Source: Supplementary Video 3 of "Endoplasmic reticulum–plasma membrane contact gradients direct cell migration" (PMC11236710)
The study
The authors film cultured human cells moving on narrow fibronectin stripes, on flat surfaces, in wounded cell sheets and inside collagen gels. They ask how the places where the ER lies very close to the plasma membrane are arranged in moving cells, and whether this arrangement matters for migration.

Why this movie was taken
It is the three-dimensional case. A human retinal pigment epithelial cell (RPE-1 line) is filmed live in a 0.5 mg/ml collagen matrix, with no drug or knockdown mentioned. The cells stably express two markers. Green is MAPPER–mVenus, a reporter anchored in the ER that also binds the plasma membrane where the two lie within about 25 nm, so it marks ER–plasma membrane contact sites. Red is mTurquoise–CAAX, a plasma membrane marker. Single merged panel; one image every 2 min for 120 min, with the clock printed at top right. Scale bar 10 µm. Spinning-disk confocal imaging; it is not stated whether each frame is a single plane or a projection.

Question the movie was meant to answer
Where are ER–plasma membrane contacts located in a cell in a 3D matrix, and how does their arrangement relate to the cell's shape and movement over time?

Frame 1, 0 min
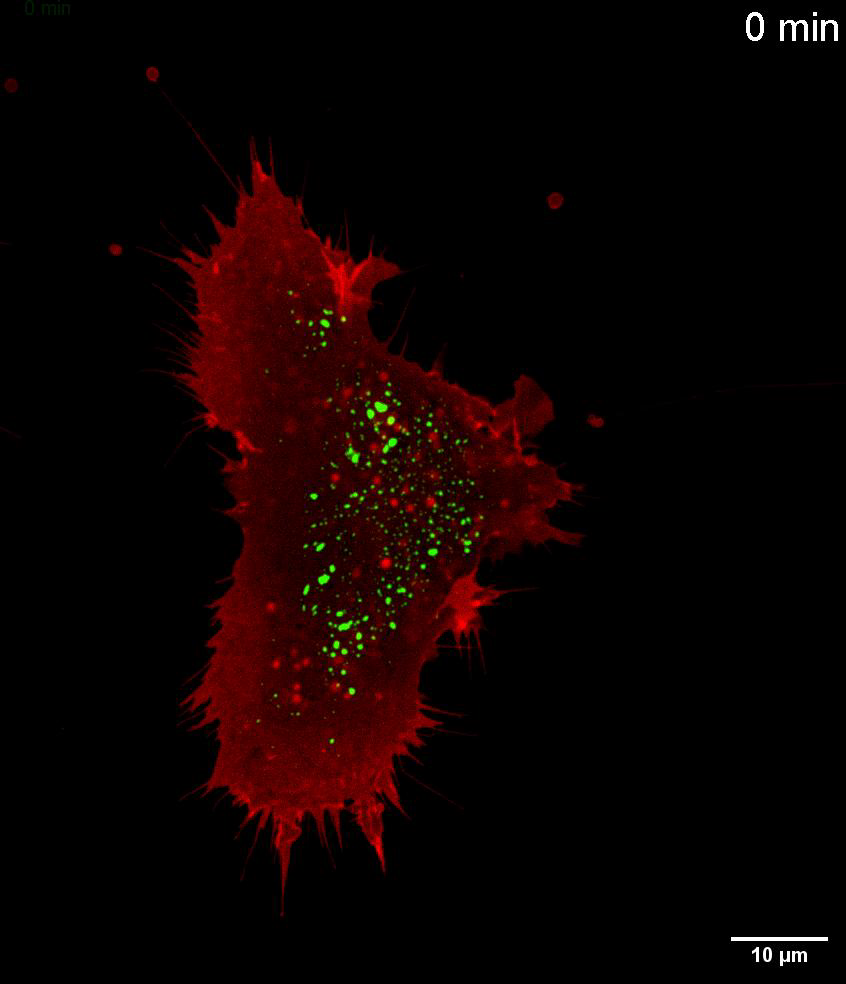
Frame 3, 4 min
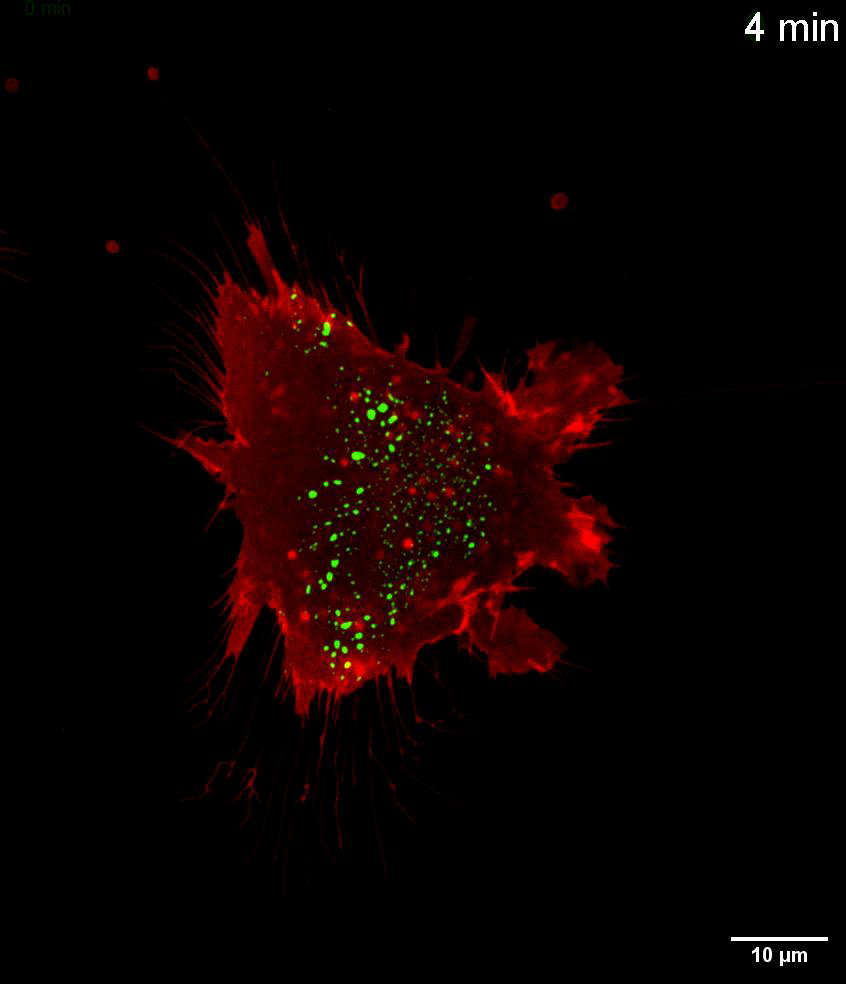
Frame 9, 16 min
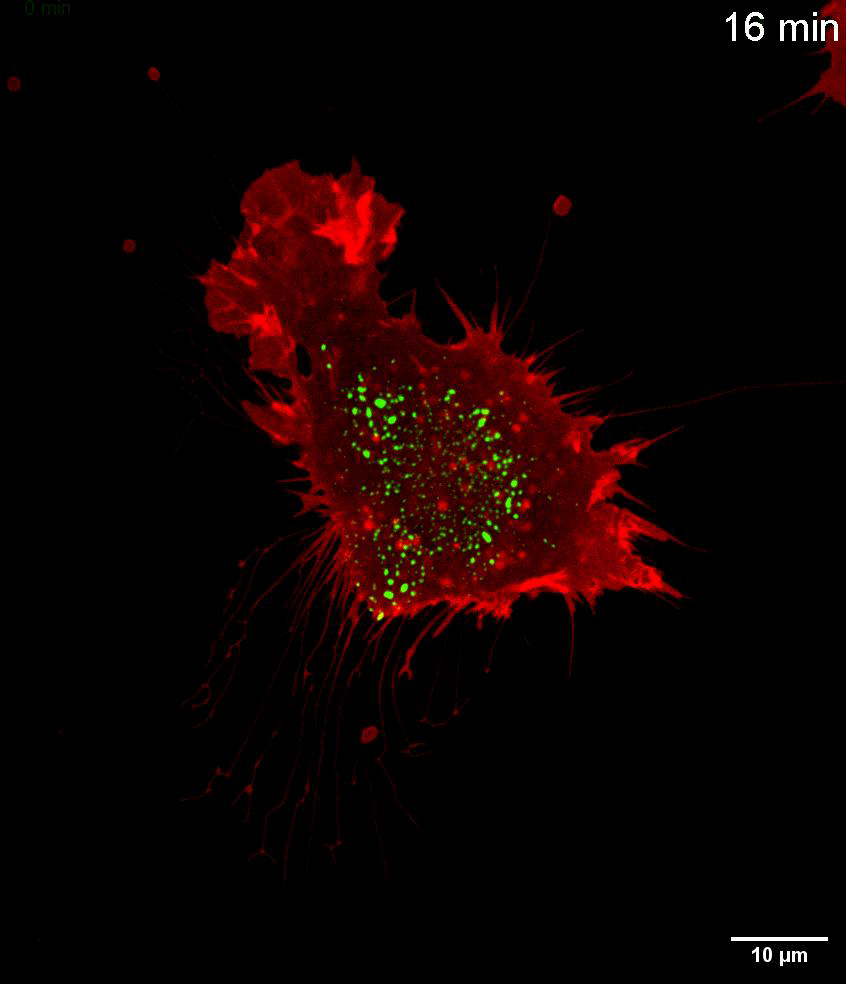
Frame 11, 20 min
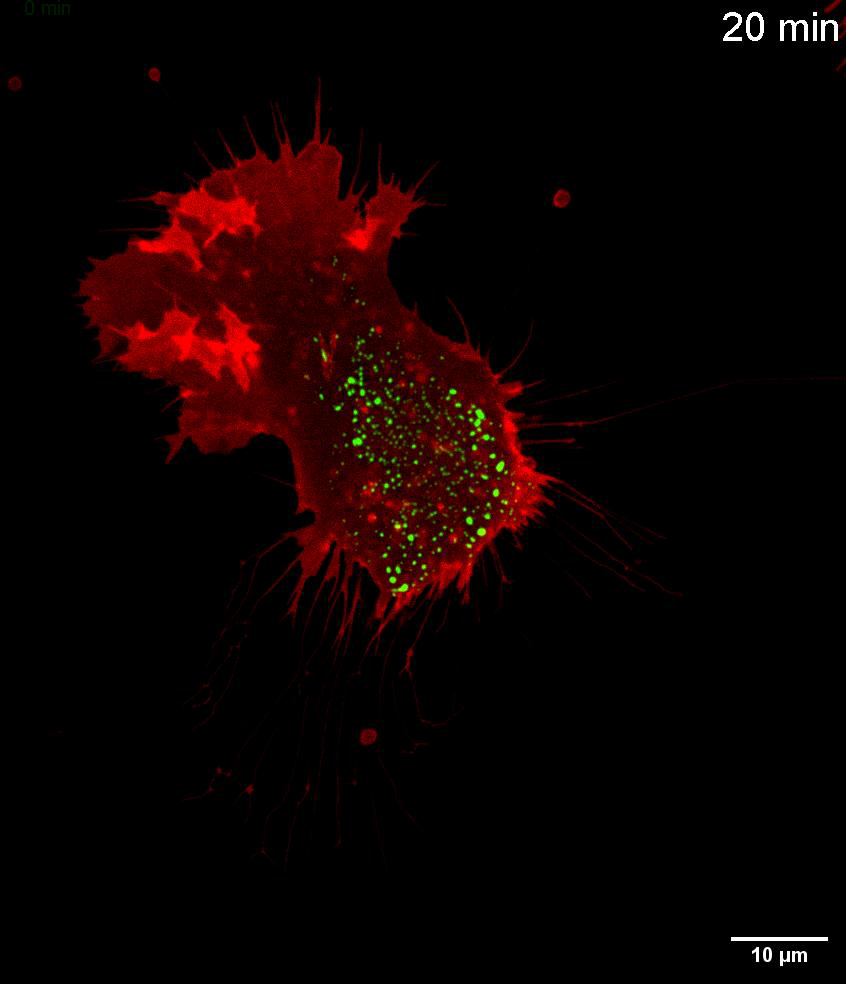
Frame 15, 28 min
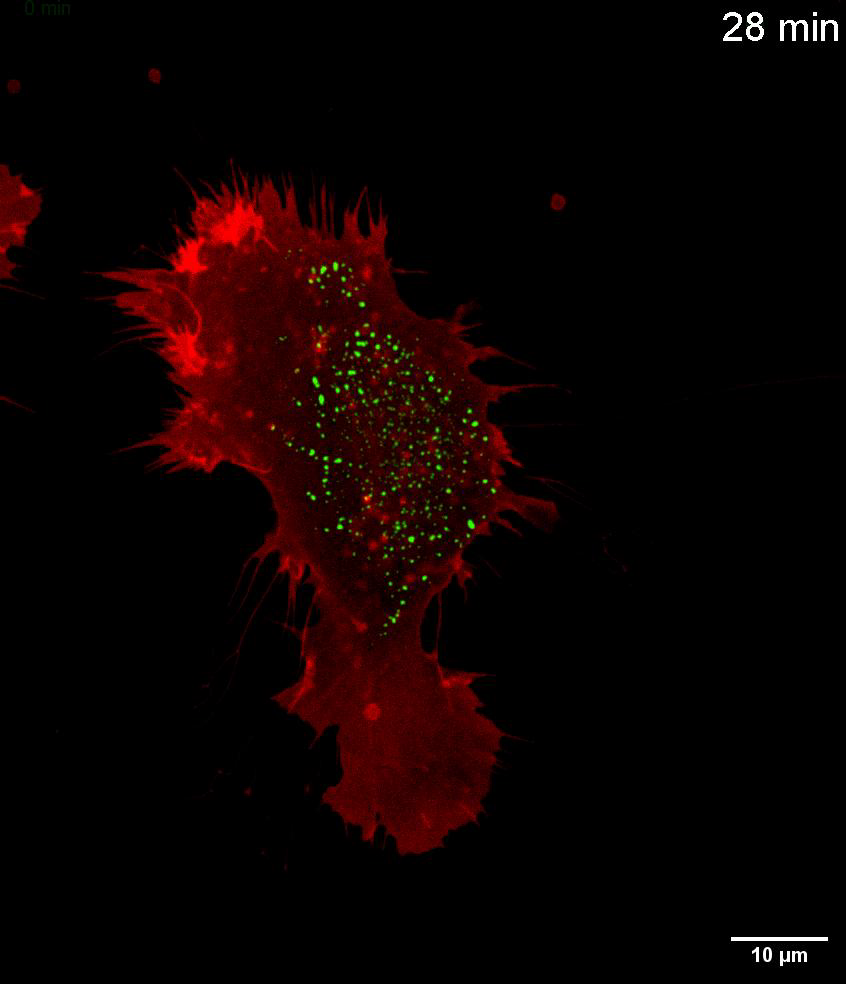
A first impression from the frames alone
Large MAPPER patches tend to mark the side that will collapse next. Seen: patches facing a sheet tend to enlarge a few minutes before that sheet's fast collapse. This happens facing the upper sheet at 48-54 min (collapse 54-58), the lower sheet at 66-68 (collapse 72-74), the upper sheet at 82-90 (collapse 90-96) and the lower sheet at 102-106 (collapse 106-110). At 0 min large patches already face the broad margin that withdraws by 8 min, and at 34-36 min they face the side lobe lost by 42. Patches at the other end shrink as new protrusion emerges. So patch position reports the present rear, while patch size seems to report the next one. Known: ER-plasma membrane contacts carry lipid transfer, calcium entry and regulation by ER-resident enzymes. Inference: contact growth behind an ageing sheet could act as a delayed local inhibitor that ends protrusion. It could equally be a passive readout of sheet age. Growth sometimes starts while the sheet is still advancing (46, 82, 112 min), which argues against withdrawal simply causing it.

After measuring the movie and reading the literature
Contact patches follow cell protrusions by ten minutes
In one filmed cell that repeatedly throws out and pulls back broad sheets, the patches where the internal membrane network touches the cell surface swelled on the sheet's side before or by its peak in five of seven sheets, trailing the sheet by about ten minutes, but patch size predicted the later collapse no better than the sheet's own size and motion.

The limits come first. This is one cell and seven sheets. No other movie repeats the collagen setting, there is no z-stack, and nothing was perturbed. The one test of prediction that could be run went against a special role for patch size.

The cell stays nearly in place and throws out broad sheets at opposite ends on a cycle of about 34 min. Contacts remain under the cell body, and the size of patches at the field border swings with the sheets. Patch size follows sheet area by 10 min (r 0.78-0.79, near zero without lag). The lag survives changes of threshold and border, although the strictest threshold is barely above the randomised limit and the first half is weaker.

Enlargement is under way by the sheet maximum in 5 of 7 sheets, or 4 of 6 whose collapse is filmed to the end. Sheets peaking at 18 and 32 min collapse without it, and the first reader's 34-42 min lobe gives little support. Patches are usually largest as collapse ends. Linked patches grow facing large advancing sheets (+9.8 px per 2 min), still grow when large sheets retract (+5.5), barely change with mid-size sheets in either direction, and shrink at bare borders. Growth thus goes with a large sheet rather than protrusion itself, and retraction alone does not explain it.

In a rhythm, a signal lagging by a quarter cycle always precedes the fall. Once sheet area and current edge motion are known, patch size adds nothing to prediction; sheet age is also the stronger correlate of loss. A lagged readout is my preferred reading. A delayed inhibitor remains possible but untested here. Compaction may add to the late rise. Focus or geometry is not excluded: small-spot brightness and width do not follow patch polarity, but haze and membrane signal do.

On stripes, Video 1's steady front stays small-patched, as expected. Video 6's single reversal shows no clear lead: contacts appear in the old front as it withdraws, and large ones after reversal.

The source paper holds most of the idea: gradients reversing around turns in 53 cells, slow contact formation and flow, and retraction after light-induced front contacts. For the collagen case, Extended Data Fig. 2p gives only an averaged profile; review Fig. R14 was not viewed. Junction formation near leading edges and seesaw protrusions are known. What remains new is a measured 10-min lag in one collagen cell, with growth facing large advancing sheets, which sits awkwardly with the paper's faster growth at the back and would need many cells to test.

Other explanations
1. Delayed local inhibitor (contacts end the sheet). For: phase order; on stripes the paper reports that induced front contacts make protrusions retract (text on Fig. 2b,c; review file 50.6% reversed, 23% side protrusion). Against: 2 of 7 sheets lack the sign, no predictive gain over edge kinematics, Video 6 shows no clear lead. No perturbation of this cell. About 15-20%; can coexist with a readout.
2. Compaction or merging during withdrawal. For: peaks at collapse end; patch count in the lower sectors also lags the sheet (r 0.63 at 8 min), so number as well as size changes there. Against: growth while large sheets advance; overall count polarity weak (0.31); field radius hardly follows patch polarity (0.10). Probably part of the late rise.
3. Focus, tilt or membrane geometry. Against: small-spot brightness and width do not follow patch polarity (0.01, 0.17); threshold-stable lag. For: green haze (0.61) and ring CAAX signal (0.57) do follow it, small-spot brightness follows sheet polarity (-0.42), ring CAAX also (-0.73), and red under patches is itself strongly rhythmic (0.69, -0.81). No z-stack. Not excluded, about 15%.
4. Chance between two rhythms: surrogates argue against it, but seven sheets in one cell.
5. Drift, bleaching, repeats: no repeated frames, debris drift about 12 px, green total does not fall. Many green pixels are saturated (about 1,600 per frame), so areas, not intensities, carry the claim.

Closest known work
Nearest: PMC11236710, the source paper (opened, passages and four figures). Same cells and reporter; gradient reversal around turns, slow contact formation, and retraction after induced front contacts are already reported. Left as new: only the repeated 10-min lag in one collagen cell, and patch growth facing large advancing sheets, which differs from its back-growth rule.
PMC3632088 (opened, passages): STIM1-marked junctions form near the leading edge and slide or dissolve in withdrawing tails; no growth-before-collapse timing, and different cells and marker.
PMC12757058 (opened, passages): seesaw oscillations of competing protrusions; no passage on the ER returned.
Not opened, search abstract only: PMC7153896 (quasi-periodic reversals on microlanes), PMC10917420 (VAPA, ER-PM contacts and focal adhesions), PMC10724141 (Rho activity follows Rac in protrusion-retraction cycles).

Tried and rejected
Overall patch-count polarity: weak, though lower-sector count does lag the sheet. First growth table selected on starting size, open to regression to the mean; it gave shrinkage facing small growing sheets (-0.114 per min). Replaced by selection on mean size with frame bootstrap. First Video 1 and 6 sizes were contaminated by the scale bar; redone with white masked. Patch size as predictor beyond edge motion: no gain. Leaky integral of sheet area: worse than a plain lag.

